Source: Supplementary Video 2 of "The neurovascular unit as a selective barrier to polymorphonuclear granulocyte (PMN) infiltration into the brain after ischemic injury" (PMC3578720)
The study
The authors examine where polymorphonuclear granulocytes (PMNs, neutrophils) are located in mouse and human brain after ischemic stroke, and use a cultured mouse blood-brain barrier model to study how PMNs interact with brain endothelium.

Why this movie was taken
It is the ischemia-like condition of a set that also has normoxic and IL-1β-stimulated endothelium. Primary mouse brain microvascular endothelial cells, cocultured with glia, had 4 h of oxygen and glucose deprivation, then 20 h of reoxygenation. The monolayer, on a filter that makes it hard to see, was placed in a flow chamber. Purified mouse bone marrow PMNs were perfused over it, allowed to accumulate for 4 min at low shear (0.25 dyn/cm2), then recorded at physiological shear (1.5 dyn/cm2). Single phase-contrast view, no fluorescent markers; PMNs on top of the monolayer look bright, and any beneath it would look dark. One image every 20 s for a stated 20 min; the printed clock runs to about 23 min. Flow direction is not stated. Scale bar 50 µm.

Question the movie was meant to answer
How do PMNs behave over time on endothelium exposed to ischemia-like conditions, under flow?

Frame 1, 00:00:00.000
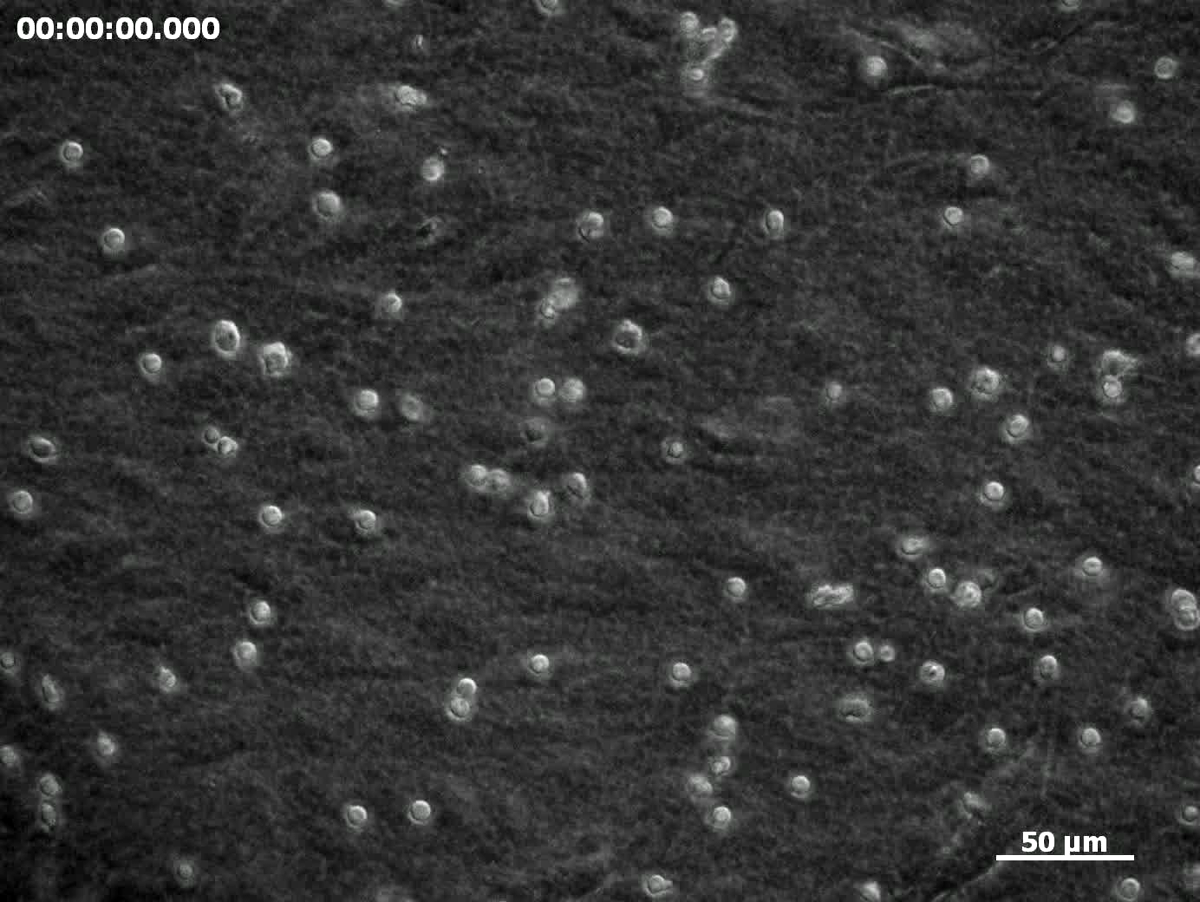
The system is the inner wall of a brain microvessel rebuilt in a flow chamber: a tight endothelial monolayer, hard to make out on its filter, with neutrophils (PMNs) brought to its luminal face by flow. In inflamed vessels, selectins slow PMNs, and chemokines presented on the endothelium then activate their β2 integrins (LFA-1, Mac-1), which bind endothelial ICAMs. PMNs can then stop, polarise, crawl and sometimes cross. Oxygen and glucose deprivation followed by reoxygenation probably raises some of these adhesion signals, and the movie asks how far along this sequence it lets PMNs go when shear pulls at them.

At this moment many PMNs have been captured but mostly have not yet changed shape. Roughly 95 lie scattered over the endothelium, brought there by low-shear loading. Most are compact, bright spheres about 8–10 µm across, as expected for cells resting on top with little spreading. A minority are already irregular or elongated, which suggests early activation, although some of these could be touching neighbours, since pairs and small clusters are present. I see no convincing phase-dark, flattened PMN beneath the monolayer; a grey disc near the centre and a dark-edged body in the upper left are too ambiguous to name. One still frame cannot separate firm arrest from loose contact; holding position or detaching under physiological shear will.

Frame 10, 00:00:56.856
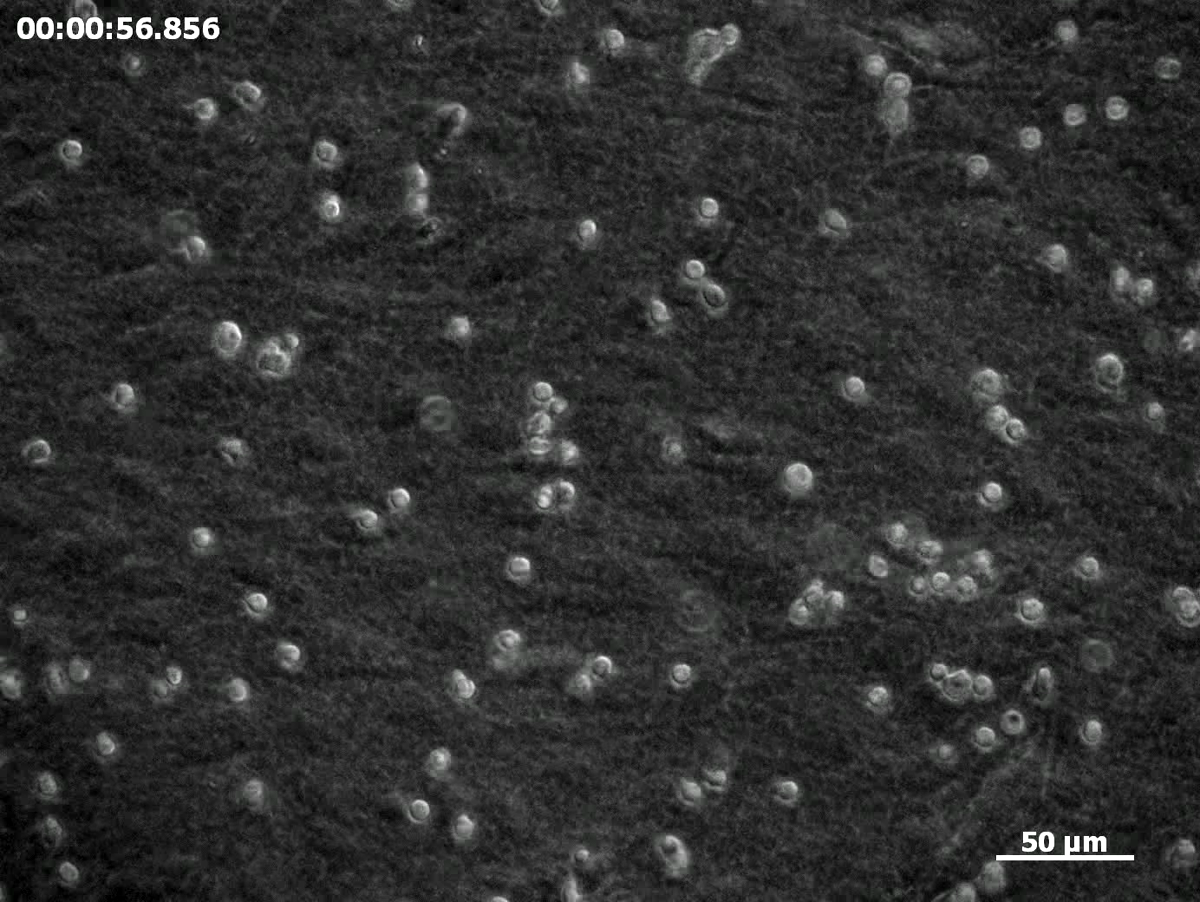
The endothelium is still recruiting PMNs while already holding some firmly. A subset, including several single round cells and the large irregular ones, keeps nearly the same place for almost a minute, as expected if activated integrins have bound endothelial ICAMs. Many others leave their positions while new cells appear elsewhere, so much of the initial contact was weak and reversible. At this sampling I cannot tell whether a given cell rolled, detached or was replaced.

Numbers rise by roughly a sixth, and faint, out-of-focus round rings probably mark PMNs drifting slowly just above the monolayer. Low-shear loading therefore seems to be still under way.

Several newcomers end up beside PMNs already in place, forming chains and groups. PMN–PMN capture through L-selectin and PSGL-1, known from other flow studies, could explain this, as could local patches of stickier endothelium. Most cells remain round and bright; sustained crawling and crossing are not evident.

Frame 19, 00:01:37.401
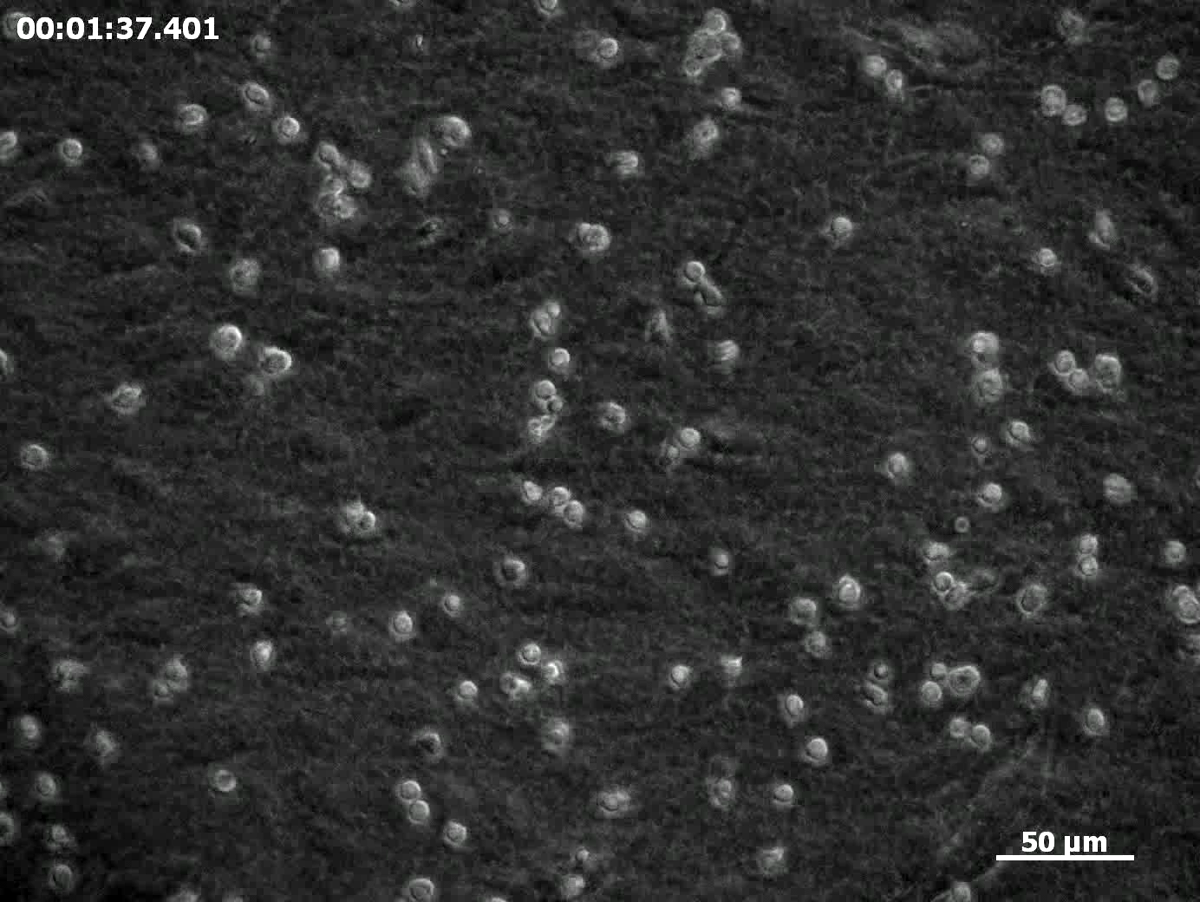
The endothelium is still sorting PMNs into those it holds and those it loses, and some held cells are beginning to change shape. The same scattered single cells and large irregular ones stay within about a cell diameter, which strengthens the case for integrin-mediated arrest. Around them turnover remains high, with new PMNs landing in previously empty areas and total numbers creeping up, so recruitment still slightly outpaces loss.

Clusters prove unstable. The crowded group on one side of the field shrinks to a few cells, while another builds around two PMNs far from it. This fits weak contacts between PMNs or brief capture better than lasting sticky patches of endothelium, though flow could also simply carry cells in unevenly.

In a PMN pair near the centre, one partner has become elongated, and a nearby cell has turned narrow and angular in place. Both probably reflect actin-driven polarisation after chemokine and integrin signalling, the step before crawling. They have hardly travelled, and no phase-dark cell shows convincing crossing.

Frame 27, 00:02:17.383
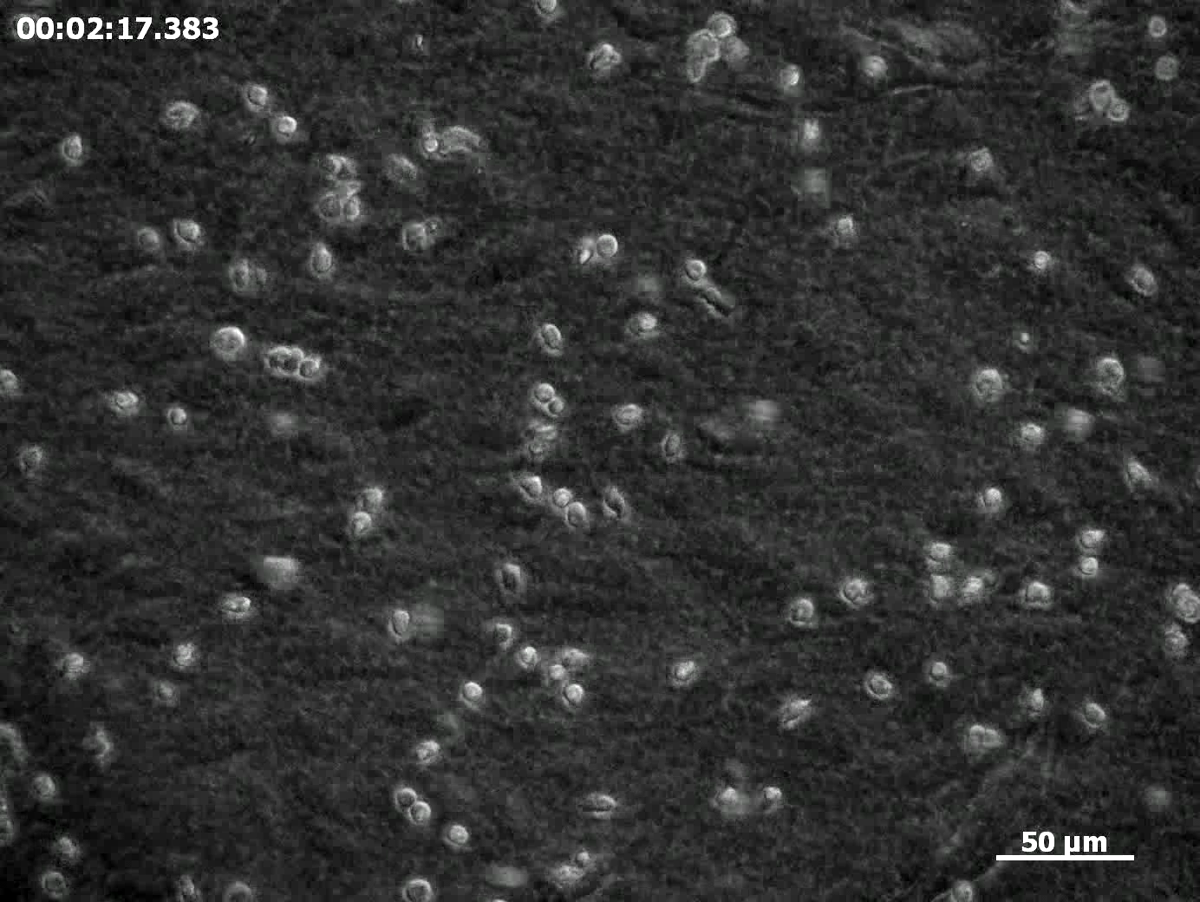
The balance has shifted from recruitment toward loss, while the PMNs that stay are spreading and polarising. Arrivals drop from roughly 40 per 20 s to about 15, the visible population falls by about a tenth, and several groups thin out: a chain of round cells on one side breaks up, and clusters lower on the same side lose members, while neighbours, including large irregular cells, remain. Adhesion is therefore set cell by cell, probably by how fully each PMN has activated its integrins.

Several blurred PMNs now appear slightly drawn out along one axis, whereas those above the endothelium had looked like round rings. They are probably moving during the exposure, which suggests the axis of flow but not its direction. With recruitment fading at the same time, flow may be starting to speed up.

Among the held cells, more become oval or angular, and the elongated partner in the central pair lengthens further while its round neighbour holds position. Actin-driven protrusion probably underlies this. Some have darker centres, but their bright rims fit flattening on the luminal surface better than crossing. Displacements are still short, so sustained crawling is not established.

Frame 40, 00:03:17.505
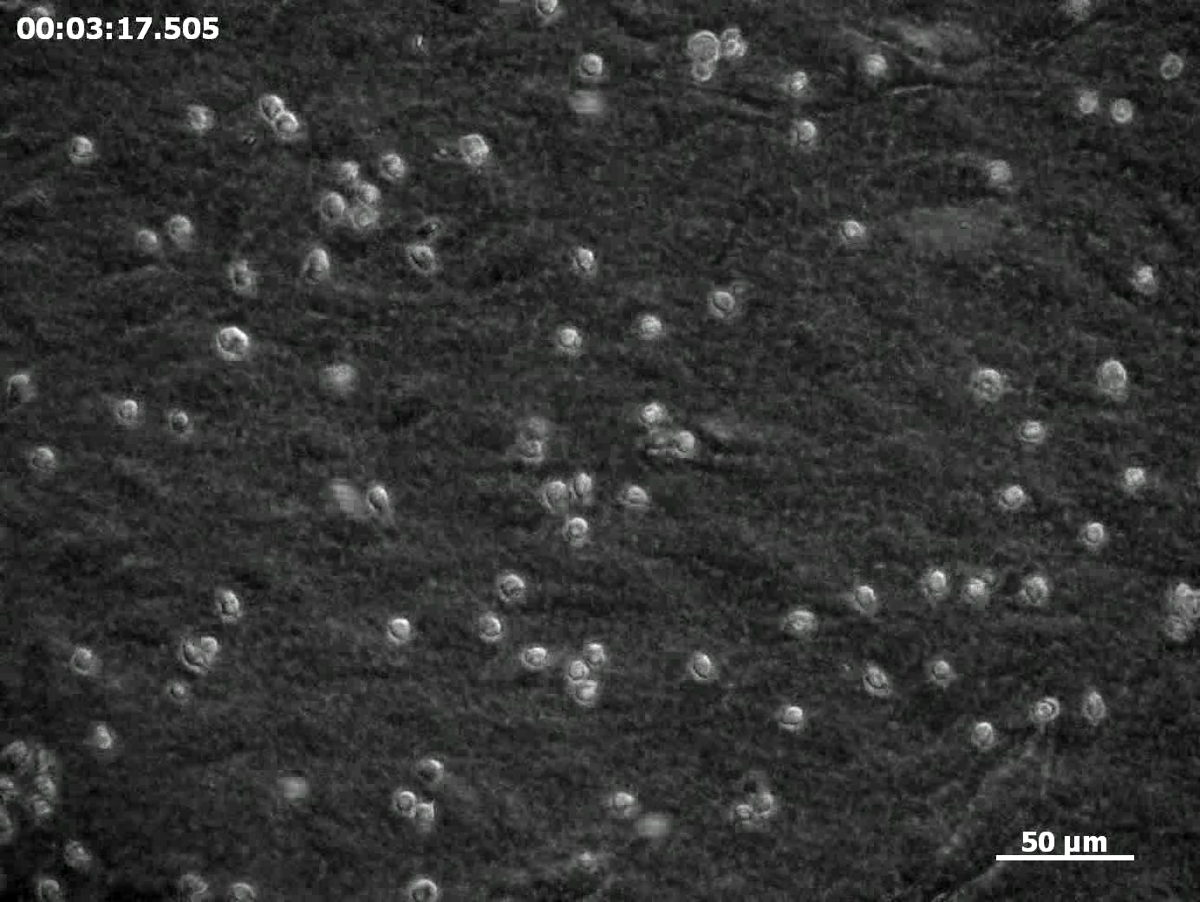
Flow over the endothelium now appears much faster, and it clears the weakly held PMNs. PMNs passing just above the surface smear into streaks about 30 µm long along one axis, where earlier they looked like round rings, so shear has very probably been raised. Landing almost stops and numbers fall by about 15%: a chain of three loosens into two separate cells that then leave, and much of the central column of PMNs disappears, while the large, sturdily attached cells stay. Those that withstand the change must hold by shear-resistant bonds, probably activated β2 integrins.

Some are pulling in rather than spreading further. The elongated partner in the central pair shortens to an oval and then a sphere, as its round neighbour is lost. A large irregular cell nearby likewise becomes compact. Retraction of weakly anchored protrusions by actomyosin probably explains this. I therefore read too much into the earlier elongation: it was reversible, not a committed step toward crawling.

Many remaining PMNs shift by several micrometres in mostly the same sense along the streak axis, while endothelial features stay fixed. Slow, shear-biased creeping or rolling on renewing bonds is likely, which hints at flow direction. No PMN shows convincing crossing.

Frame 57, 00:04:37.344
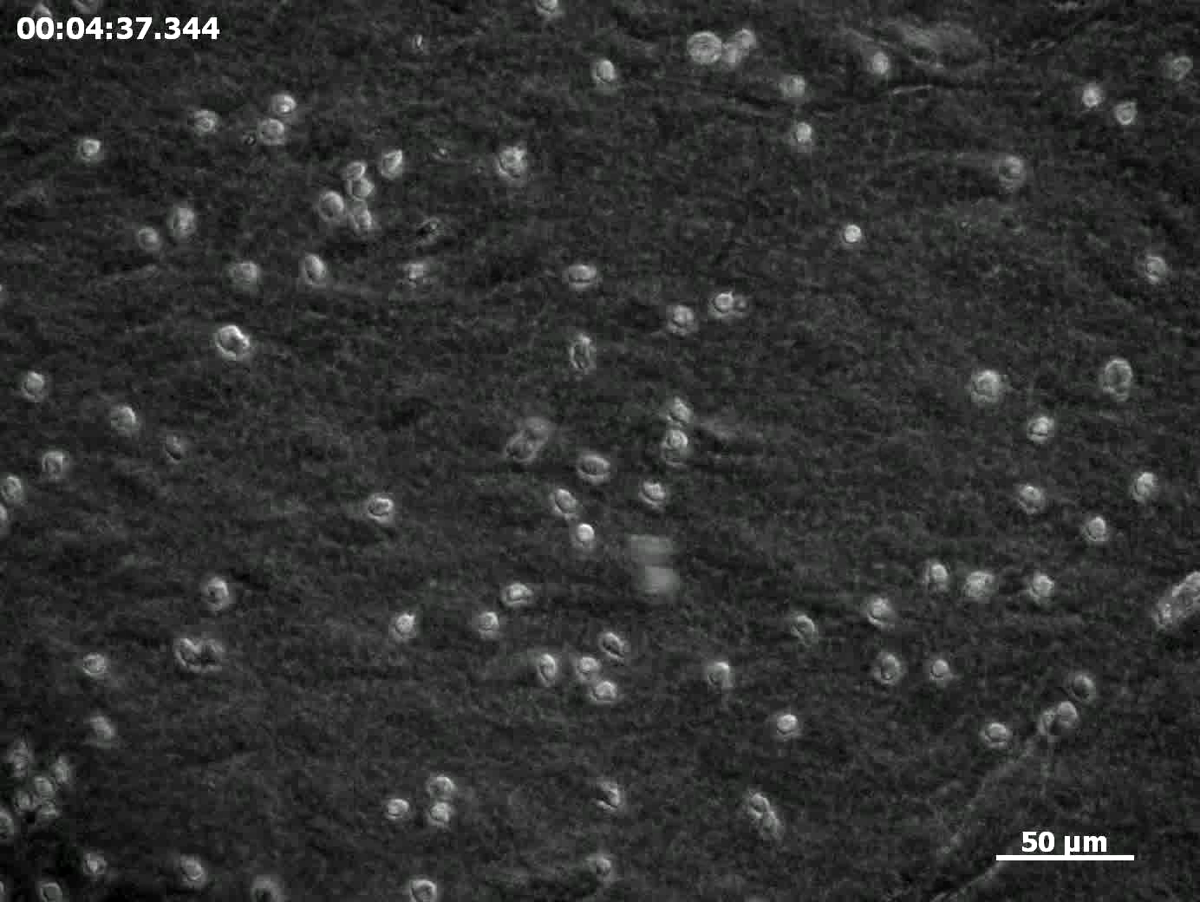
The PMNs have moved from being sorted to being active on the endothelium: most of those present now hold on, and many are polarising at once. Nearly every cell can be matched across this interval and net loss is small, as expected if integrin bonds now hold most of them. They stay mostly round until about four minutes, then many turn oval, angular or two-lobed. This comes one to two minutes after passing PMNs first streaked, so prolonged pull by faster flow may contribute to the shape change, although chemokine signalling needs time too and could explain it alone.

Real crawling now seems likely in a few cells. One PMN in the upper part of the field travels about 14 µm, spreading as it goes and then compacting. Drift along the streak axis still dominates, but neighbours move different distances and a few go the other way, so my reading of creeping or rolling pushed by shear was too passive. Most cells still move only about 3 µm per minute.

One PMN flattens and dims in place. Crossing, spreading or partial detachment all remain possible.

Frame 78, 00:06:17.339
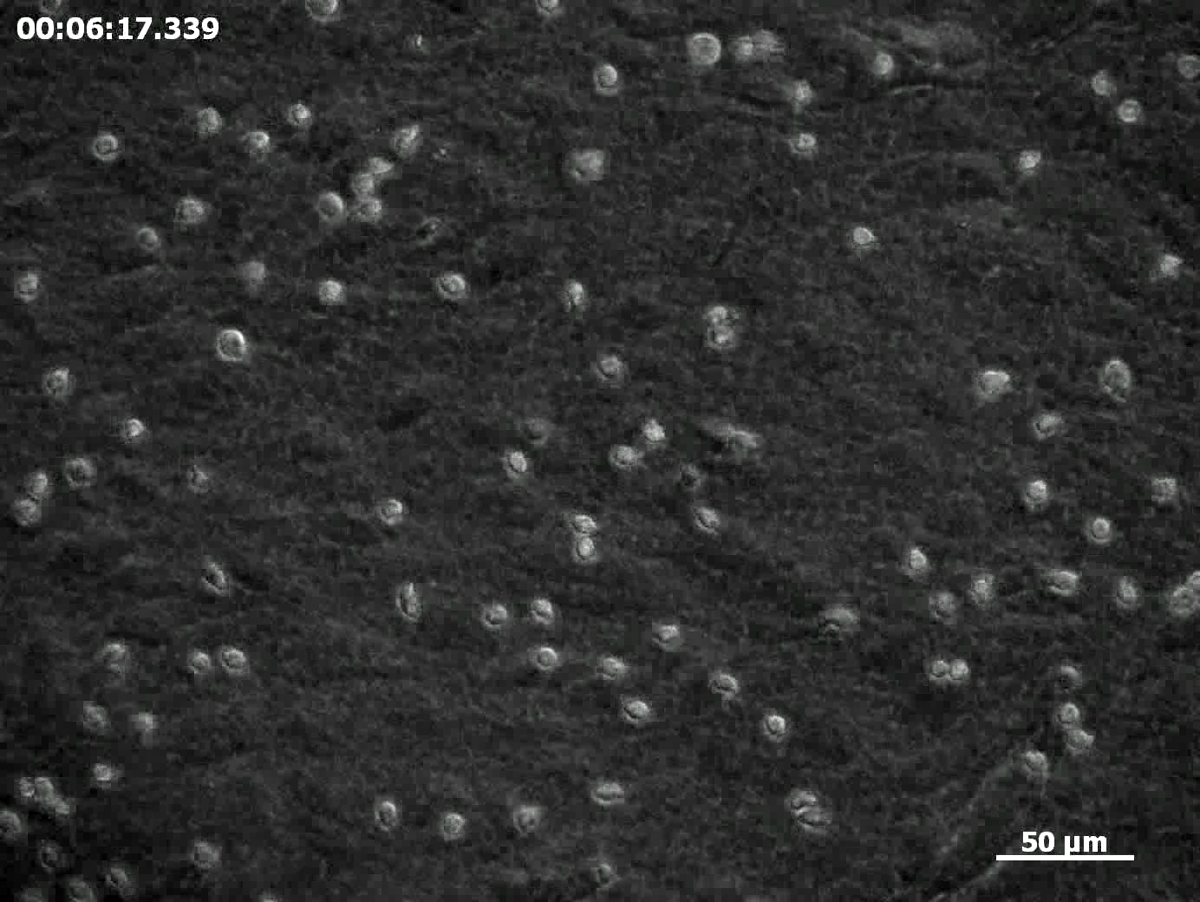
The PMNs have gone from polarising to widespread crawling, and the endothelium keeps nearly all of them. Few cells are lost, yet most change position, typically by several micrometres to about 15 µm. The upper PMN noted before holds back, then spreads and advances, covering roughly 25 µm in all, mostly after five minutes. Many still drift the same way along the streak axis, but others go across or against it. Repeated actin protrusion and rear release on renewing integrin bonds, biased by flow, probably drive this.

Crawling PMNs also meet and part: two become a single spread outline, then separate again, while a large two-lobed body resolves into two PMNs. Some "large irregular cells" I treated as single were therefore touching pairs.

Near the centre, one PMN leaves a neighbour, exposing a small, darker cell, and another PMN moves off and stretches into a faint, thin shape. The dark cell is the best crossing candidate so far, but strong flattening could look the same.

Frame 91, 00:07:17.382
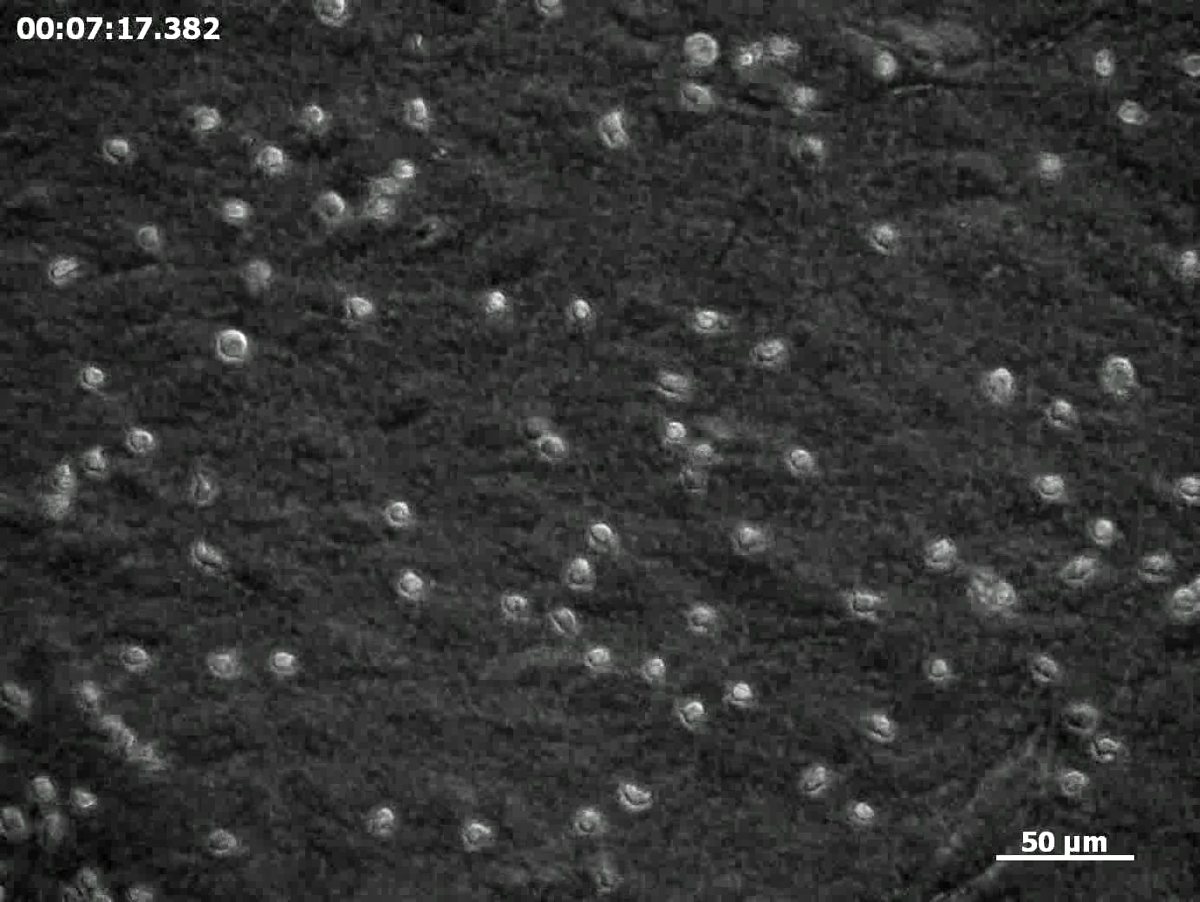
The PMNs keep crawling over the luminal surface, faster than before but still held by the endothelium. Most can be followed through the minute, moving about 5–20 µm, so adhesion strong enough to resist flow does not stop them travelling. The bias along the streak axis is clear, yet one cell goes against it and others move across it, so drag alone cannot explain the motion. A few hardly move, including a large round PMN. Two cells may have been carried about 30 µm in 20 s, or lost and replaced.

Contacts remain transient: several pairs separate, one pair loses a member, and two PMNs merge into a cluster.

The PMN that looked thin and faint near the centre leaves as a bright, compact crawler while a faint patch stays behind, so I should not read that shape as crossing. The small dark cell stays put as a crawling neighbour reaches it, and becomes paler; it remains an unproven crossing candidate.

